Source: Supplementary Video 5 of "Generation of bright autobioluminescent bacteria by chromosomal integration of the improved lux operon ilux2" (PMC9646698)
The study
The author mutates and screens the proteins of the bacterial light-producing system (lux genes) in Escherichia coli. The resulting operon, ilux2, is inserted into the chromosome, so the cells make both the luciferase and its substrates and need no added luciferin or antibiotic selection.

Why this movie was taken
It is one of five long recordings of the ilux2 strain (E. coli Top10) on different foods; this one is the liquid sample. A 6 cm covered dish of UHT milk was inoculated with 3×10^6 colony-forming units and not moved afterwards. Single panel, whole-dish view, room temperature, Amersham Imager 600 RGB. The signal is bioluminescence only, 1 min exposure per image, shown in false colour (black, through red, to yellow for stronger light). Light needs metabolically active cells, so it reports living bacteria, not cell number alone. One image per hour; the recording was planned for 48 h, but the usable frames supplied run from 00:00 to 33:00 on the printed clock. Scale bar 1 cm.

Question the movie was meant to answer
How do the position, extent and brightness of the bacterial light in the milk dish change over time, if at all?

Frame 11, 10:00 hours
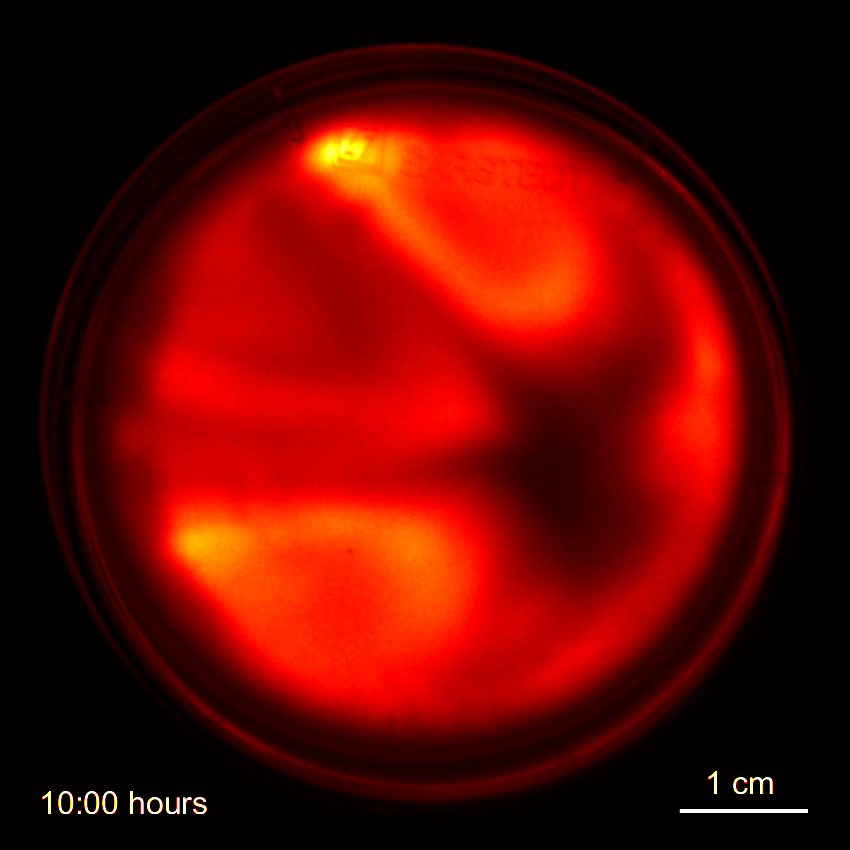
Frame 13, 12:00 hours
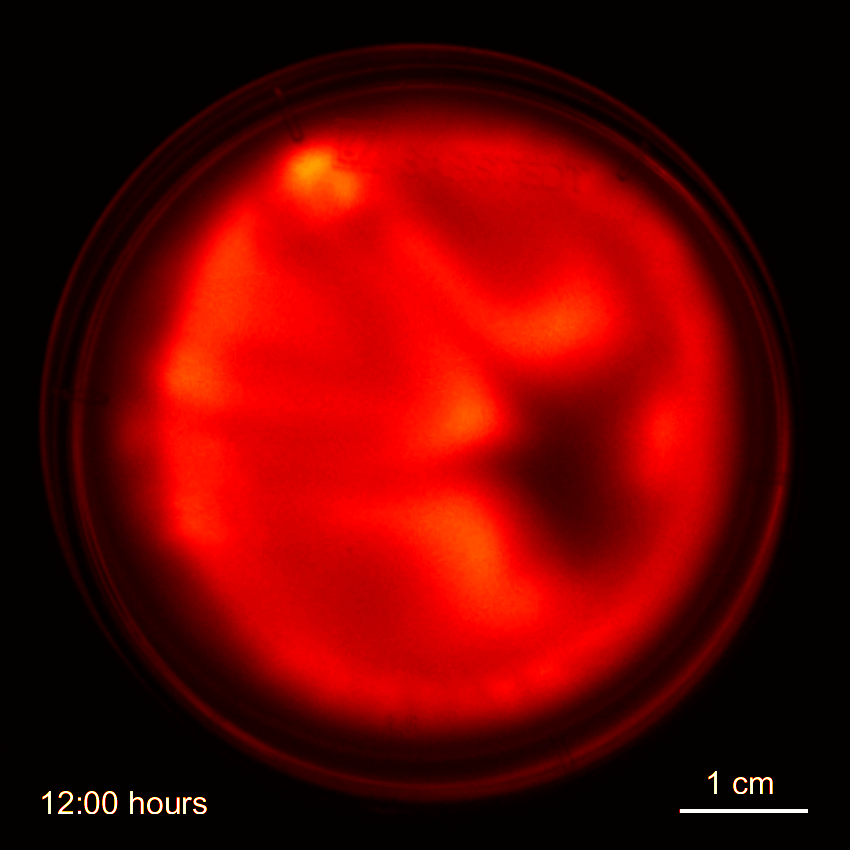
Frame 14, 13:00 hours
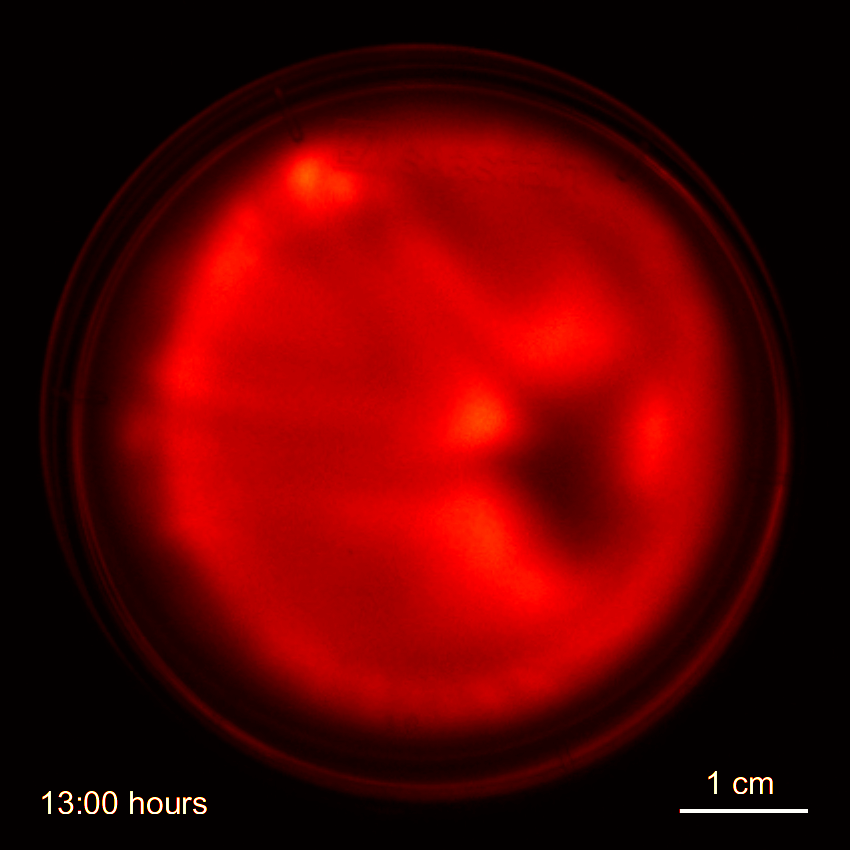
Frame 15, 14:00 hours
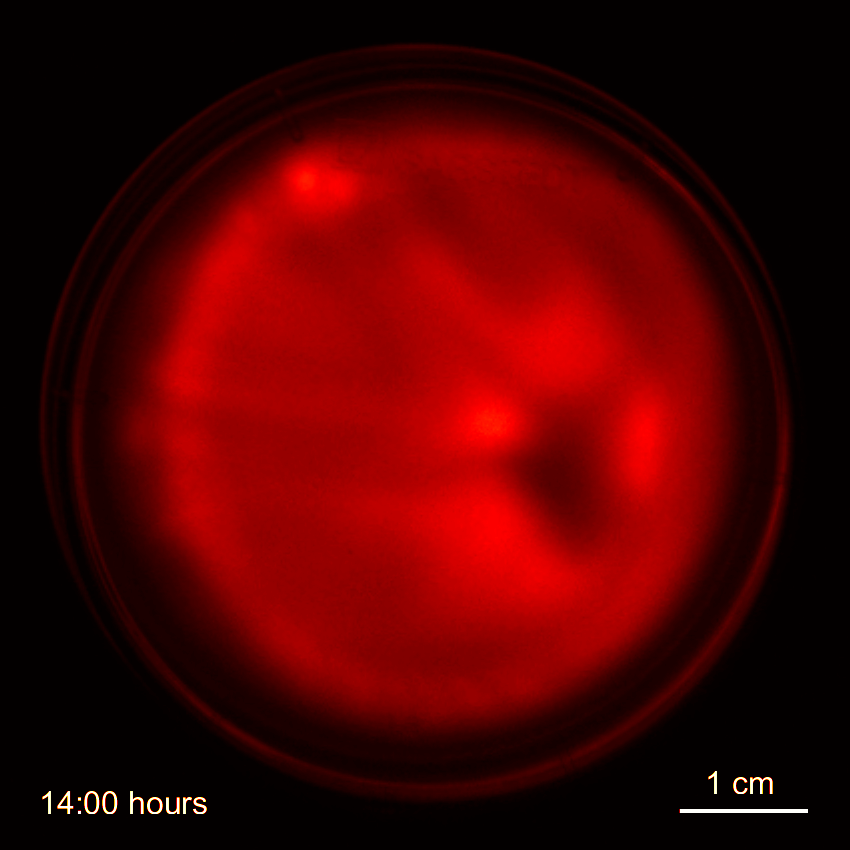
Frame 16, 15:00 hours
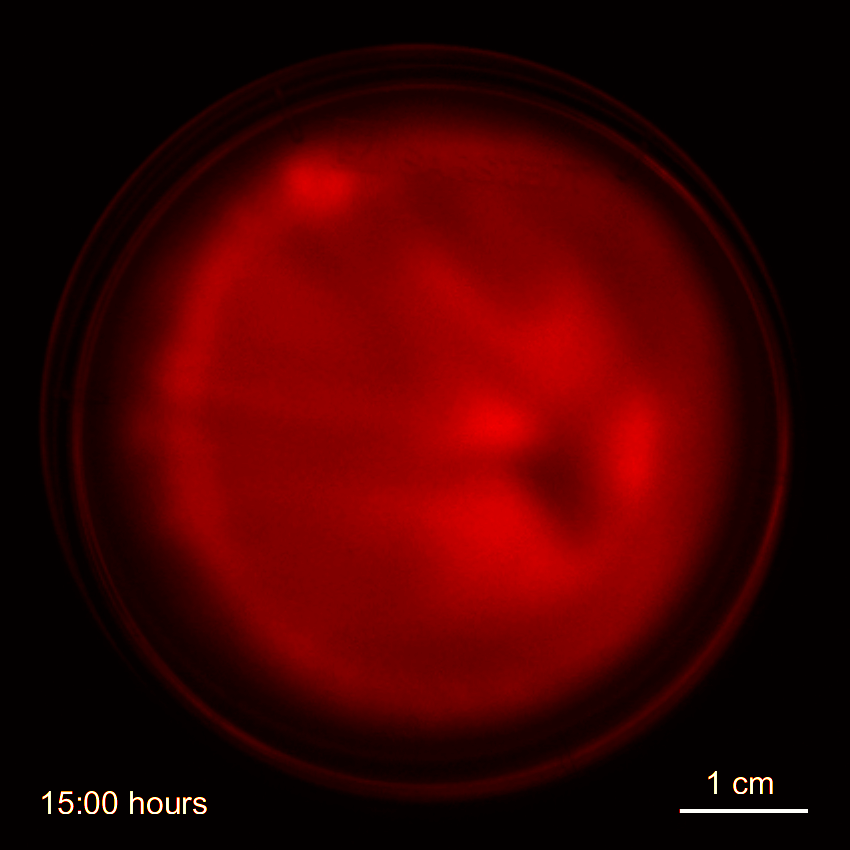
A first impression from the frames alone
Places that dim first recover last: the order of the run-down is roughly reversed in the recovery. Seen: the upper and lower-left wall populations peak and start to dim around 10:00 to 12:00, the pocket borders follow by about 13:00 to 14:00, and the pocket gains until about 16:00. The recovery then begins in the pocket and reaches the upper left last. Inference: a fixed internal delay in each cell (for example a switch of food a set time after exhaustion) would keep the original order. Reversal suits a shared resource such as O2 that returns first where demand is lowest. The left interior, which was also fairly sparse yet recovered late, does not fit cleanly.

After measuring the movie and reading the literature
Dimming milk glow returns as a sweeping wave
In the one still dish of milk filmed, the light of glowing E. coli faded and then partly returned as a band that crossed the dish in about four hours; it started in the patch that had peaked last, but across the rest of the dish the order of return was not the reverse of the order of fading.

The reversal rule fails its main test. If places that dim first recover last, the relation should hold across the dish. Leaving out the pocket, the correlation of first-peak with recovery time is +0.05 over 442 points. Removing the dish-wide gradient gives -0.31, which 25% of rotated or mirrored maps match. The test was able to see a reversal: a planted one gave -0.87 in the same area. Dropping an equal disc anywhere else (67 positions) keeps the correlation between -0.33 and -0.64, so the pocket carries it.

What the first reader saw at the extremes is real. The pocket peaks last (15.6 h) and recovers first (24.5 h); the upper wall cluster peaks first (8.9 h) and recovers last (28.5 h), though its rise is marginal. Over the whole dish the correlation is -0.42, or -0.70 with the gradient removed; 11% and 6% of null maps do as well. Of 36 region pairs 24 are reversed, but 16 of 28 without the pocket.

The firmer finding is the second rise itself. It occurs at 552 of 573 points (over 5%), as a band that starts in the pocket and along the lower right and reaches the upper left about four hours later. Position explains 92% of its timing outside the pocket, and first-peak time none. Second peak and collapse follow at nearly fixed intervals. The dish does not move, and bright and dark outlines stay put while the band crosses them.

The cause is untested. A constant delay from the first peak is rejected: the interval varies more (SD 2.35 h) than recovery time itself (1.14 h). Oxygen returning where demand is lowest suits the pocket, but no measure of earlier light predicts recovery elsewhere. A food switch timed from a later event, acid, milk depth or tilt all remain open, since none was recorded. At about 1 cm/h the band is too fast for diffusion across the dish (inference from established diffusion rates).

This is one milk dish. None of the four other movies, all solid or thick foods, shows a sweep. The source text gives the 11 h maximum and uneven spread but not the recovery, and Fig. 8e stops at 24 h; the supplement adds only a legend. Successive light phases in lux E. coli are known from bulk cultures (PMC9496673); the lateral sweep is what remains new. A gelled-milk dish with a set density gradient and an oxygen map would decide.

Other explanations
(1) Oxygen returns first where demand is lowest, giving a true reversal. For: pocket first and upper wall last; whole-dish rho -0.42, plane-removed -0.70. Against: outside the pocket +0.05, and plane-removed -0.31 is within chance (25% of null maps), although the test finds a planted reversal; brightness does not predict recovery; lower left peaks second earliest yet recovers before left interior and upper left. 20%.
(2) Fixed delay from first exhaustion to a second food. For: successive light phases from food switching are known; rise-to-peak interval is nearly fixed. Against: recovery minus first-peak time has SD 2.35 h against 1.14 h for recovery time itself. This rejects a constant delay from the first peak; a switch timed from a later event is open. 20% for a food switch as main cause.
(3) Milk depth, dish tilt or temperature gradient. For: strong plane fit. Against: none was recorded; decay gradients in mashed potato (x -1.9, y +1.4 h/100 px, R2 0.55) and potato (+0.3, +0.6, R2 0.47) point elsewhere than in milk (-0.3, -0.4), which argues against one fixed imager gradient, though the samples differ. 35% as contributor.
(4) Display scaling, flicker, dish movement or scattered light. Against: some regions rise while others fall; no shift; blur and veil tests; a blurred simulation keeps the true order. <3%.
(5) Cells carried by flow. Against: outlines do not move at 20-30 h. Flow of dissolved matter without moving the visible outlines is not excluded. 5%.

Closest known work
Nearest: PMC9496673 (opened). Constitutive luxCDABE E. coli gives successive light phases, with dips and rises assigned to amino acids, glucose, acetate and xylose. Same: light falls and rises again within about a day. Differs: defined medium, bulk signal, no map. What is left as new is only the lateral sweep of the second rise across a still dish and its timing map.
PMC5990789 (opened, passages): bioluminescent E. coli in still microtitre wells form moving bright aggregates and oscillating patterns over 24 h. Same: space-time light patterns in still liquid. Differs: aggregates, assigned to phoretic or pH-driven interaction; no single recovery sweep or comparison of dimming and recovery order in the passages read.
PMC11591670 (opened, passages): lux E. coli in hydrogel; light per cell falls with layer thickness, attributed to oxygen or nutrient limits. Differs: no lateral wave.
PMC9646698 is the source (opened).

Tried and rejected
Reversal as a whole-dish rule: fails outside the pocket although the test finds a planted reversal. Fixed delay from first peak: interval spread too large. Brightness as predictor of recovery: near zero outside the pocket. Display, drift and blur artefacts. Cell transport: outlines do not move. A shared imager gradient: no common direction. The two-peak finder used on all movies caught the 0-5 h spreading phase in milk, so its +0.77 there was discarded; thresholds in the other movies are equally rough. A weak third rise at 36-40 h shrinking to the centre was seen but not pursued. Not run because impossible here: oxygen, pH or depth measurement, a repeat milk dish.

